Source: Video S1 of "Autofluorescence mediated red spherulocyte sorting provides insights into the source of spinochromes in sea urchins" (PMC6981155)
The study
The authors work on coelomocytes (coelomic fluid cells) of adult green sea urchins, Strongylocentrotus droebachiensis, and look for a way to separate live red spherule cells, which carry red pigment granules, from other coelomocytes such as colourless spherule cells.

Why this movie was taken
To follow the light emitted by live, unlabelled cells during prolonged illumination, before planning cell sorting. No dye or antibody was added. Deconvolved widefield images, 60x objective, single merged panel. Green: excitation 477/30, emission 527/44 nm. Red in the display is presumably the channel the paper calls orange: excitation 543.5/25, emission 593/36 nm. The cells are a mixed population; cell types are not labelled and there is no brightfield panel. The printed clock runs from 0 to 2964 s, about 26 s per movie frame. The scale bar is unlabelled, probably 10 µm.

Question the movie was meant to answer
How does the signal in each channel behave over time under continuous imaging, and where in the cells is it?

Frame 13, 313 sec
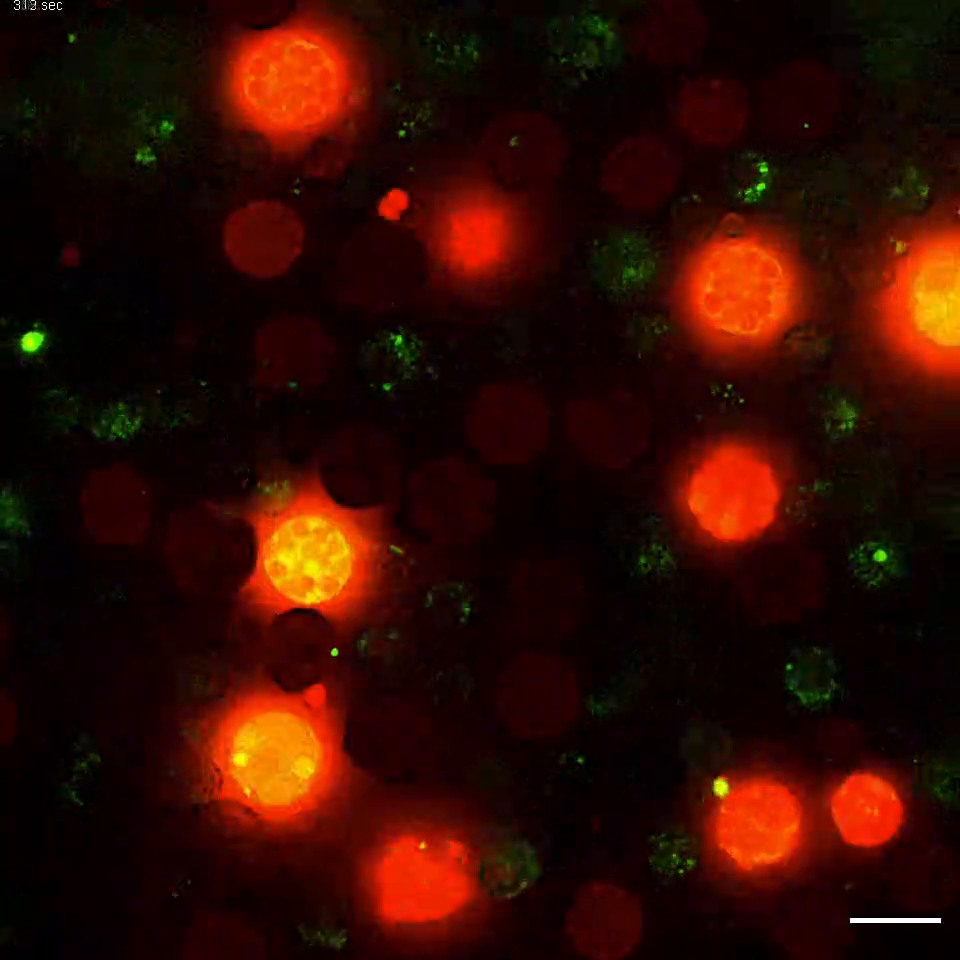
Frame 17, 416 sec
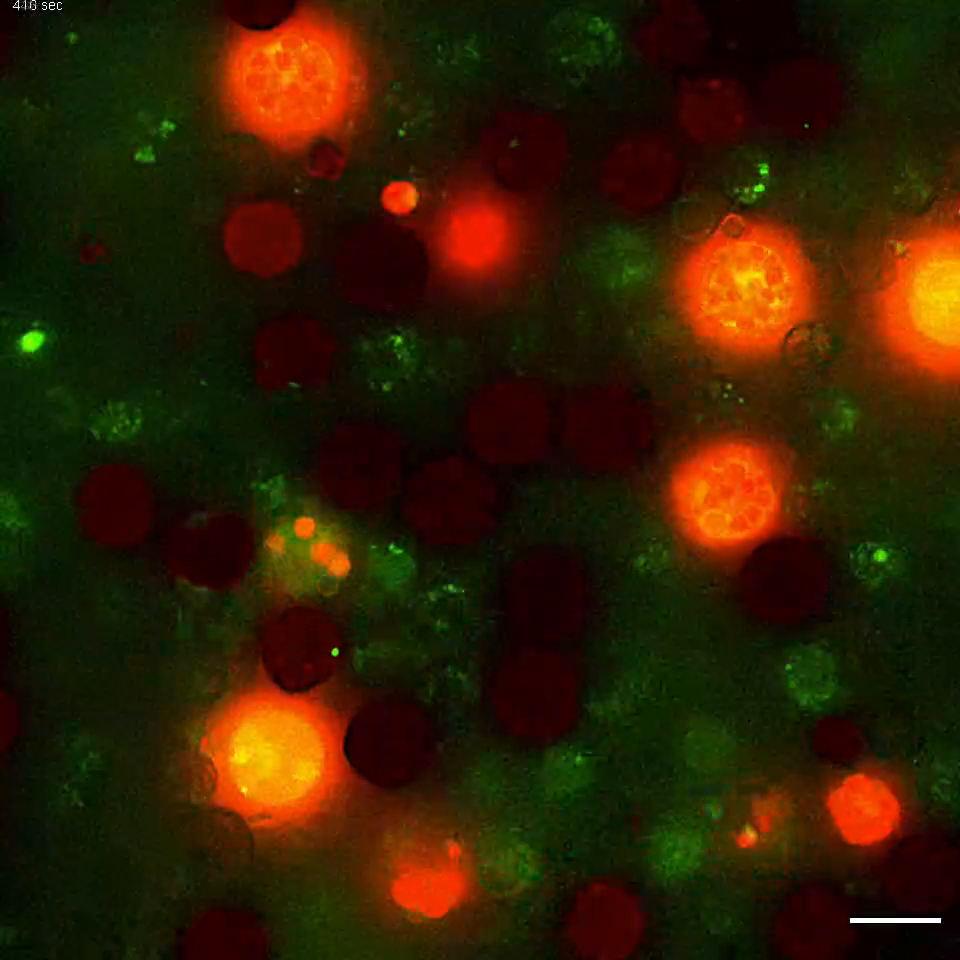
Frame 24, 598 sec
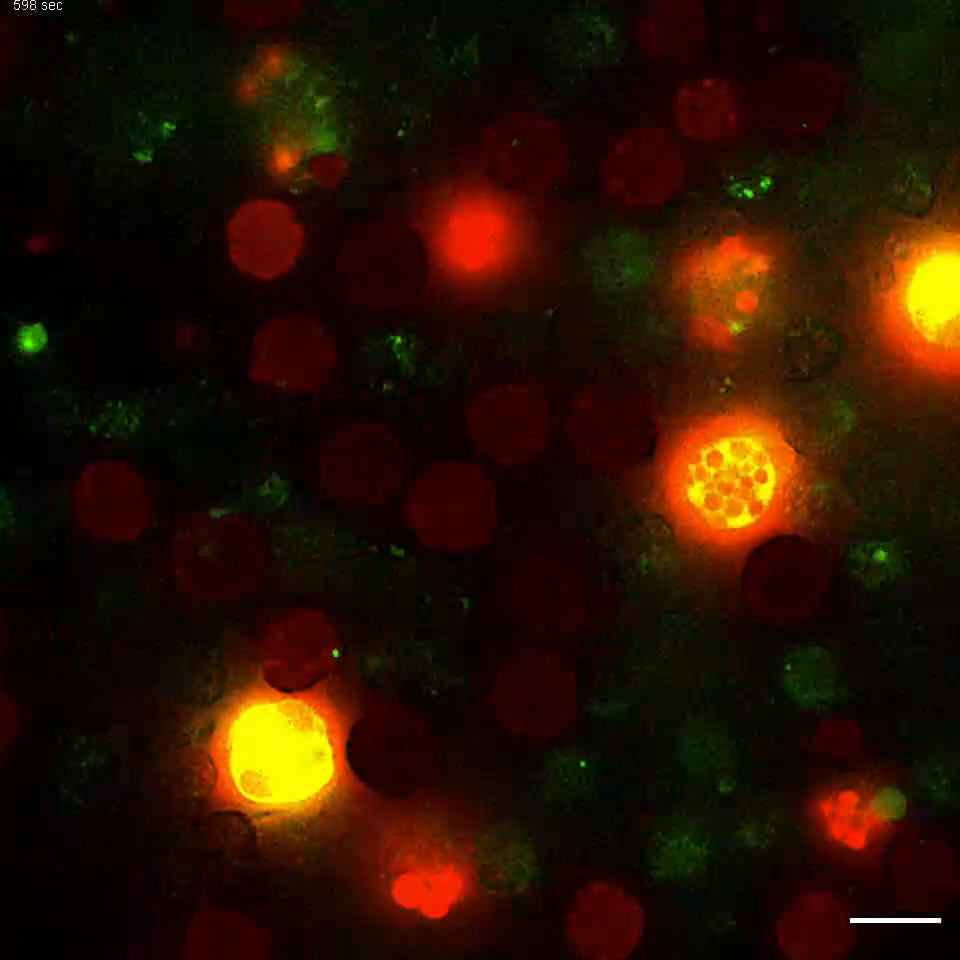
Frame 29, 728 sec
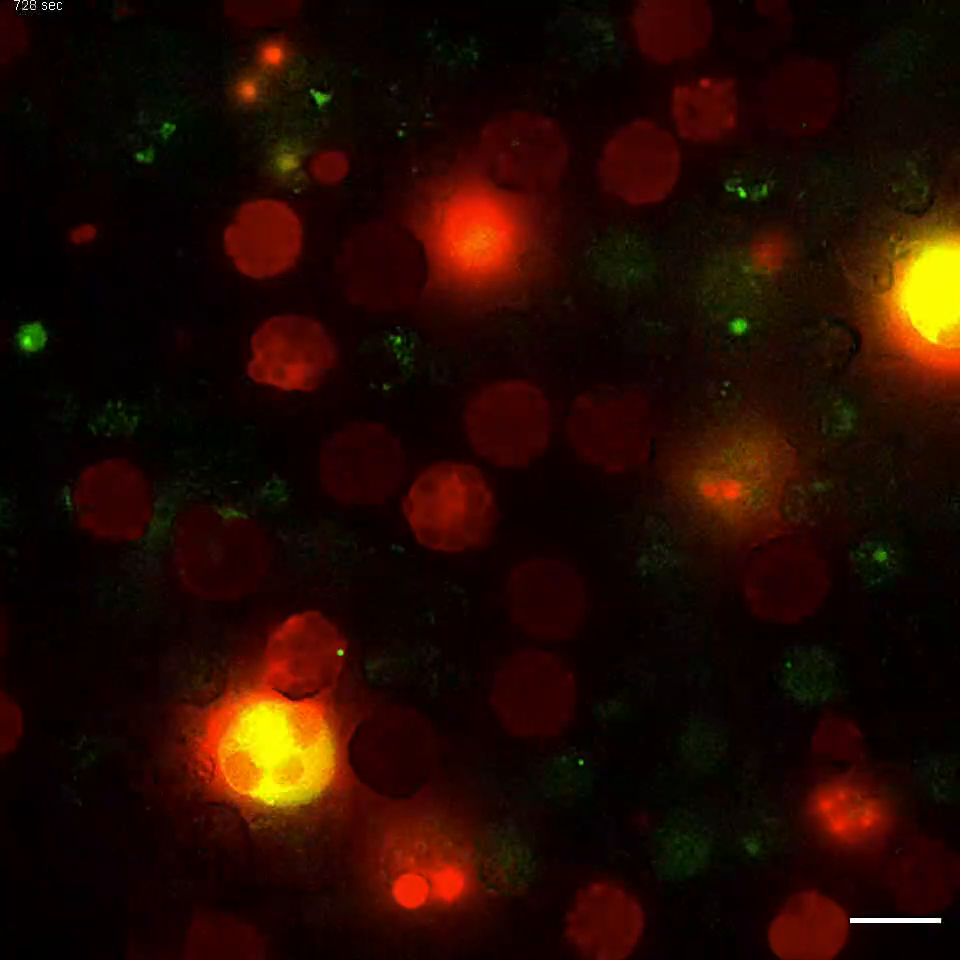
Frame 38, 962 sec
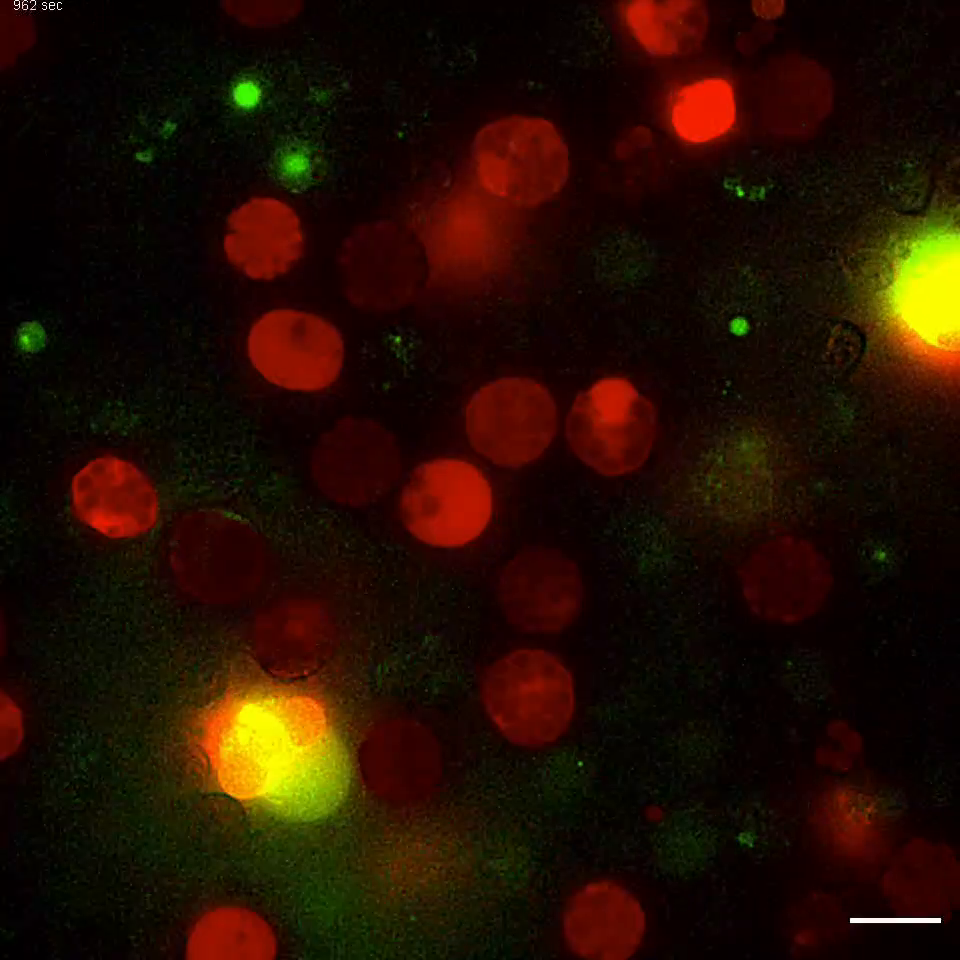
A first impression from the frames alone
Contrast inverts from bright spherules to dark spherules in a bright network, as expected if concentrated pigment dequenches when it leaks. Early on, spherules are the bright objects. Later the surrounding cytoplasm outshines them, and in the second wave rounded dark bodies sit in a rising 593 nm network before the cell fills evenly. Whole-cell emission appears to rise as material leaves the granules, which simple redistribution would not produce. Concentrated naphthoquinone may be self-quenched or hidden by inner-filter absorption, and fluoresce on dilution or binding. Leakage would then be reported as gain, much as in dye-dequenching assays.

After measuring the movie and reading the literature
Sea urchin pigment seems to brighten leaving granules
Under prolonged light, about half of the red immune cells in this sea urchin movie light up between their pigment granules, leaving the granules as dark spots, and glow several times brighter before going dark, which suggests but does not prove that the pigment glows better once it leaves the granule.

Red spherule cells store pigment in packed spherules. The first reader saw spherules turn from bright to dark within a brightening network and proposed that leaking pigment is dequenched. The tests that would settle this, namely 3D signal, lifetime, dark rupture and a dilution series, cannot be run on these files.

The inversion is real, but in part of the population. In 16 of 29 red cells viewed, cells that had stayed dim develop a bright red field around rounded dark bodies. In eleven measured cells the mean rises 3.6-8.8 fold, in ten without swelling, and falls in one frame to 0.14-0.36. Ten early cells do something else: their spherules brighten in red until the display clips, and their network is green, as the paper describes. The reader merged two behaviours.

Does leaving the spherule itself brighten the pigment? One Video S3 cell suggests so. Its opaque spherules stay dim while an almost transparent bleb brightens in five bursts and fades between them in 58 of 59 frame steps, so free pigment is not slowly photoactivated there. For the first three bursts neither the neighbouring cell nor the background jumps.

Several measurements pull the other way. Signal rises 1.3-4.6 fold before contrast appears, in all ten cells tested. Once filled, two of five cells fall but three still gain 5-9%. Dark bodies do not drop below their former level in nine of ten, though glare may hide this. In the bleb, optical density rises in only two of five bursts, and three bursts coincide with a step in the brightfield mask, so a refocus or gap is possible. Intact spherules brighten in other cells. Some light-driven change inside spherules therefore precedes or accompanies release.

I favour higher emission on release at about 0.65, with change of chemical environment at least as likely as dilution, because cells do not swell. A light-made product remains a serious rival. Grey values are contrast-adjusted, so ratios are approximate.

The paper reports rising signal, green around sacs and joint loss of pigment and orange light. It does not report the orange inversion, its size, the bleb bursts or quenching; Fig. S1 is a still of sorted cells with unequal brightness. The nearest precedent I opened is C. elegans death fluorescence, where gut-granule anthranilate is proposed to dequench on release; light-driven endosome rupture offers the trigger. What is left as new is the cell type and pigment, not the principle.

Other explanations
1. Environment change on release (pH, binding, loss of metal or matrix) rather than dilution: about 0.35. Fits all 10 measured cells that did not swell; untested, and a branch of the best explanation. 
2. Light-made fluorescent product, formed in spherules or during escape: about 0.25 as main cause. For: rise before contrast in 10 of 10 cells (x1.3-4.6); gradual brightening inside spherules in ten first-wave cells, S2 and S3's middle cell; slow further rise in 3 of 5 filled cells; the effect is confined to the lit field (paper). Against: S3 bleb falls in 58 of 59 steps between bursts (one cell), so already free pigment is not being photoactivated there. 
3. Inner filter alone (loss of absorbance unmasks emission): about 0.1. For: upper S3 cell OD 0.97 to 0.58 while red goes 26 to clipping. Against: in epi-illumination a dense spherule absorbs at least as much light as a pale bleb but emits less; strong re-absorption at 593 nm is not excluded. 
4. Plain redistribution of constant signal: about 0.05. Totals rise in 11 of 11; contrast adjustment, black level and axial redistribution could inflate the ratio. 
5. Focus, deconvolution, codec or acquisition gap: below 0.05 for the inversion (16 cells, asynchronous), but cannot be excluded for the suddenness of three of five S3 bursts.

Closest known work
Nearest: PMC3720247 (Coburn 2013, opened). Dying C. elegans emit a burst of anthranilate fluorescence when gut granules fail; new synthesis is excluded and dequenching by pH and/or concentration is proposed, with uranin as test dye. Same: stored natural compound brightens on granule failure. What is left as new here: the case of red spherule cells and their presumed naphthoquinone, in the orange channel, under imaging light. The mechanism is not new. 
PMC3735983 (opened): review of the same, as a possibility. 
PMC4685267 (opened): dye-sensitised light ruptures endosomes, with brightening before escape read as pH rise; same trigger and a model for the pre-contrast rise; added dyes. 
PMC6963288 (opened): vacuolar anthocyanin quenches other dyes; dense natural pigment suppresses fluorescence, no release. 
PMC6981155: source, opened. 
Searches 17, 18, 26, 27, 28, 34: no paper on this in red spherule cells among titles and openings; PMC only.

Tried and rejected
Red inversion in the first wave: rejected, 0 clear cases in 10. First crops mis-centred by the sheet title bar, redone. Lamp or exposure steps: neighbour and corner do not follow the first three bursts. Swelling as dilution: areas unchanged in 10 of 11. 'Rise stops at even fill' as a general rule: withdrawn, true in 2 of 5. The 100-fold per-photon estimate: withdrawn, bleb OD does not track red and is tiny. Tying bursts to one emptied spherule: failed. Separate green in the second-wave network: none beyond display colour. A check stopped at cell L; its burst analysis was rerun in a check.

